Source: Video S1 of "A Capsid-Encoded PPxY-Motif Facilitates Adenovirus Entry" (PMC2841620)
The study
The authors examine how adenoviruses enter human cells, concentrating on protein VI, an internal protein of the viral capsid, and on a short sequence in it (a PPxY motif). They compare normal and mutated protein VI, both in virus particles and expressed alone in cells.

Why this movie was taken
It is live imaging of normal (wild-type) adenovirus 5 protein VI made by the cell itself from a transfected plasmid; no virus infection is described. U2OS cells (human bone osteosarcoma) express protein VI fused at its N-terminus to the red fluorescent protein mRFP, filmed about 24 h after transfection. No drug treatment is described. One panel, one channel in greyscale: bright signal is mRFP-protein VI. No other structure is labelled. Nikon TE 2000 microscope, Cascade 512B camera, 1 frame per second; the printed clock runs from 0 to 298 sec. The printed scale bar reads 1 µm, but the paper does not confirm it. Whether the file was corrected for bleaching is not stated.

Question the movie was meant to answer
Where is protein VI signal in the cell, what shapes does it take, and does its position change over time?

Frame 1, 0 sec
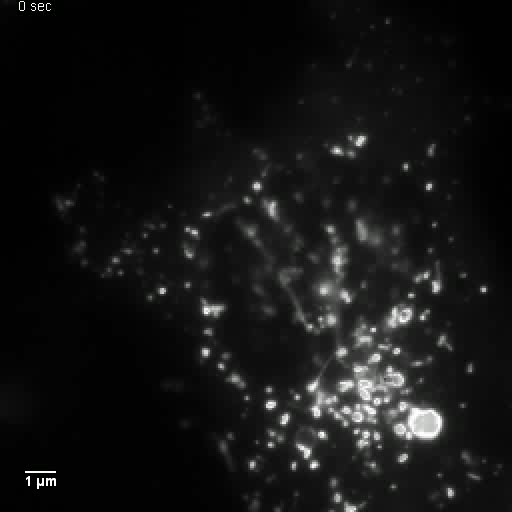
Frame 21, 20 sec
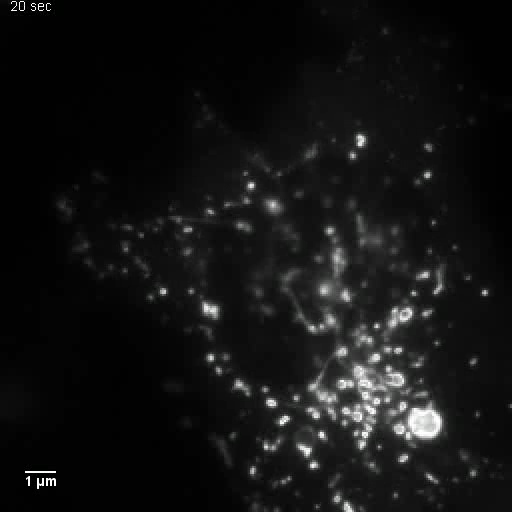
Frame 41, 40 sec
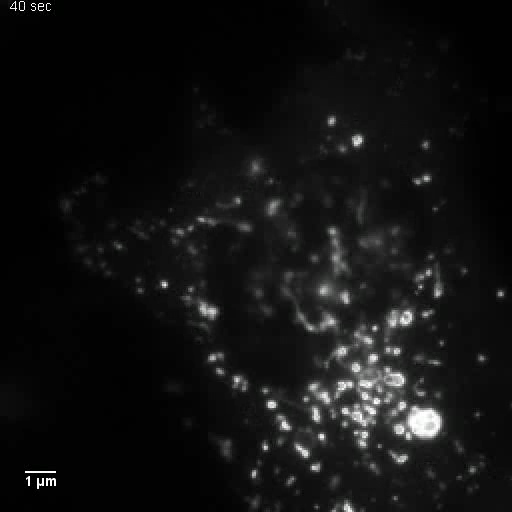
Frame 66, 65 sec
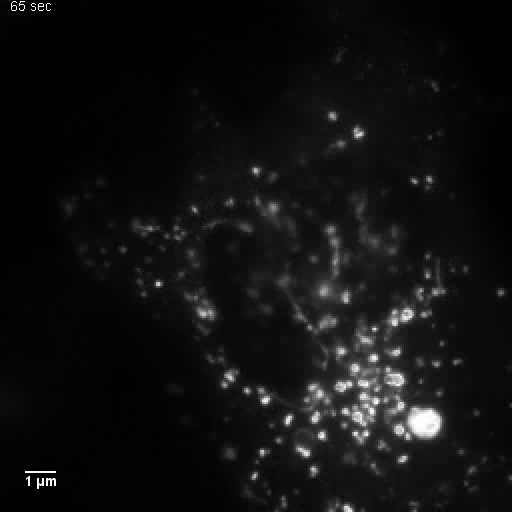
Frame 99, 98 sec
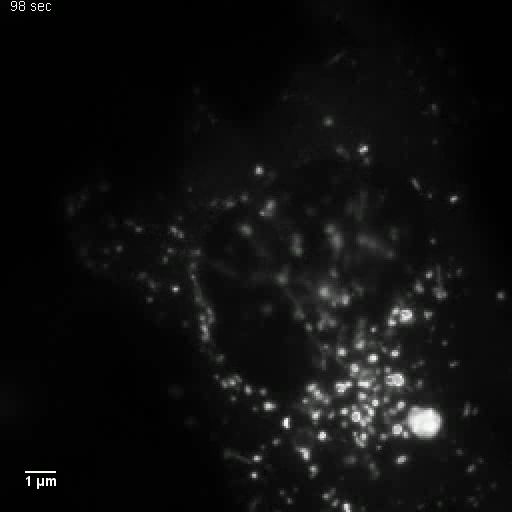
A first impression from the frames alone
Many clustered vesicles change from rings to solid spots over the first two to three minutes. Seen: at 0 sec many cluster vesicles have bright rims and dimmer centres; by about 153-174 sec most look solid. The notes follow filling only in the largest body. The large weakly labelled vesicle below the cluster keeps its hollow outline, so blur affecting everything equally is not a complete explanation, although small rings blur before a large one. Inference: many compartments may lose lumenal fluid together (osmotic or light stress) or sort protein VI inward. A serious rival is an imaging or processing effect in which the brightest centres were clipped or mapped to a lower value and became bright as they bleached; that would weaken the limiting-membrane reading for the bright vesicles.

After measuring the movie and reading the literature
Vesicle 'filling' is probably a display artefact
In one movie of one cell, the largest protein VI body seems to fill in mainly because off-scale pixels were drawn grey and turned white as the dye bleached; two smaller rings may show the same thing or may truly shrink, and the file cannot decide.

Adenovirus protein VI tagged with mRFP sits on vesicles around the nucleus. The first reader noticed that vesicles looking like rings at the start look solid after two to three minutes, and asked whether they lose fluid or pull protein VI inside.

Two limits come first. Raw images are not available, so the display conversion cannot be inspected. And for the two small vesicles the decisive contest is a draw: a truly shrinking shell fits as well as a display effect (mean error 20.5 against 21.2 for the upper ring, 17.2 against 15.2 for the blocky vesicle).

The change is seen in three of four bodies examined, in one cell; the fourth could not be tracked. 'Many' is not established, because only about three isolated rings per frame pass a strict test at the start and most dark centres are gaps. General defocus is excluded by the constant width of dim dots.

The largest body is the clearest case. Its interior starts as a flat grey plateau near 200 inside a rim at the top of the scale. The rim moves inward at an unchanged 250-255 until the centre reaches 254 at about one minute; then the body dims. Its outer slope falls from the start, as bleaching predicts. When this body really brightens late in the movie, centre and edge rise together. Opposite early behaviour is what is expected if pixels above white were drawn grey and returned through white as they bleached. Run backwards, its late decay reaches about 333 on a 255 scale, shown as 205.

The small vesicles are compatible with this but do not prove it. Ordinary clipping fits them clearly worse. However, no single fold slope works under one scaling rule: 0.64 for the body, 0.45 and 0.3 for the others with whole-frame bleaching, and the flank-based scaling that rescued the blocky vesicle failed for the upper ring. The upper ring has a rim segment of only about 166, and its fitted radius falls from 4.2 to 2.2 pixels while its amplitude rises about as conserved membrane protein would. Real shrinkage there remains open. The faint vesicle that stays hollow never nears the ceiling, so it fits both readings.

The passages found by keyword in the paper do not mention the change, and Figs 4, 5, 7, 8 and S6 do not plot it. Video S2 shows no rings but is coarser. Macropinosome shrinkage is known, over about ten minutes and measured with luminal dye (PMC9203271).

I put a display artefact as main cause at about 70%: 85% for the largest body, 60% for the small ones. The cause is inferred, not seen. Raw frames or a luminal dye would decide. Until then, filling of these rings should not be read as protein VI moving inward.

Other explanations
(a) Real shrinkage by loss of luminal fluid: about 20% as main cause; most alive for the upper ring. For: shell fit equals the fold; radius 4.2 to 2.2 px and amplitude 122 to 191 by frame 201 (x1.57), close to what conserved membrane protein plus whole-frame bleaching would give (about x1.45, my arithmetic). Against: does not explain the largest body, whose rim stays at the display ceiling while its centre fills; for the blocky vesicle (4.2 to 3.2 px, amplitude x1.17) the same arithmetic predicts about x0.7. Untested: fluid dye, cell volume.
(b) Inward sorting of protein VI: about 5%. For: absolute centre brightening. Against: needs an inward front with constant peak at the display ceiling.
(c) Focus drift: about 3%. Against: constant width of dim puncta.
(d) Saturation without inversion: about 2%. Against: gives flat white centres; frame-1 centre is 200 inside a 255 rim, and fits are worse.

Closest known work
Nearest paper opened: PMC9203271 (by keyword): macrophage macropinosomes shrink to about 20% of volume between 5 and 15 min by ion efflux. Same: vesicle shrinkage, relevant only to the rival reading. Differs: cell type, slower, measured with dextran. PMC2841620 (source; keyword passages): same movie, no mention of this change. PMC5325606 (by keyword): later protein VI PPxY and galectin-8 work during virus entry; passages seen do not describe it. PMC11368818 (search listing only, not opened): optical artefacts in widefield microscopy. What is left as new: nothing established; possible true shrinkage of one ring is untested.

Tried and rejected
- Ring score by centre/rim contrast: mixes vesicles with gaps and shows no clear decline; replaced by hole detection.
- Several seeds (322,408; 336,406; 360,436; 366,332) were gaps or merged vesicles.
- Whole-object radial profile of the upper ring pulled to a neighbour; redone in a clean sector.
- Small round vesicle: tracking contaminated; dropped.
- Whole-frame scaling with slope 0.45 misfits the blocky vesicle (error 59, no better than clipping at 52); flank scaling used afterwards.
- Flank scaling for the upper ring gave 7x.
- My first-draft view that real shrinkage was only 8% likely: withdrawn after the shell model fitted equally well.
- Exact mirror fold (slope 1) for the body: not exact.
- Fixed-threshold hole counts in S1 and S2: too sparse.

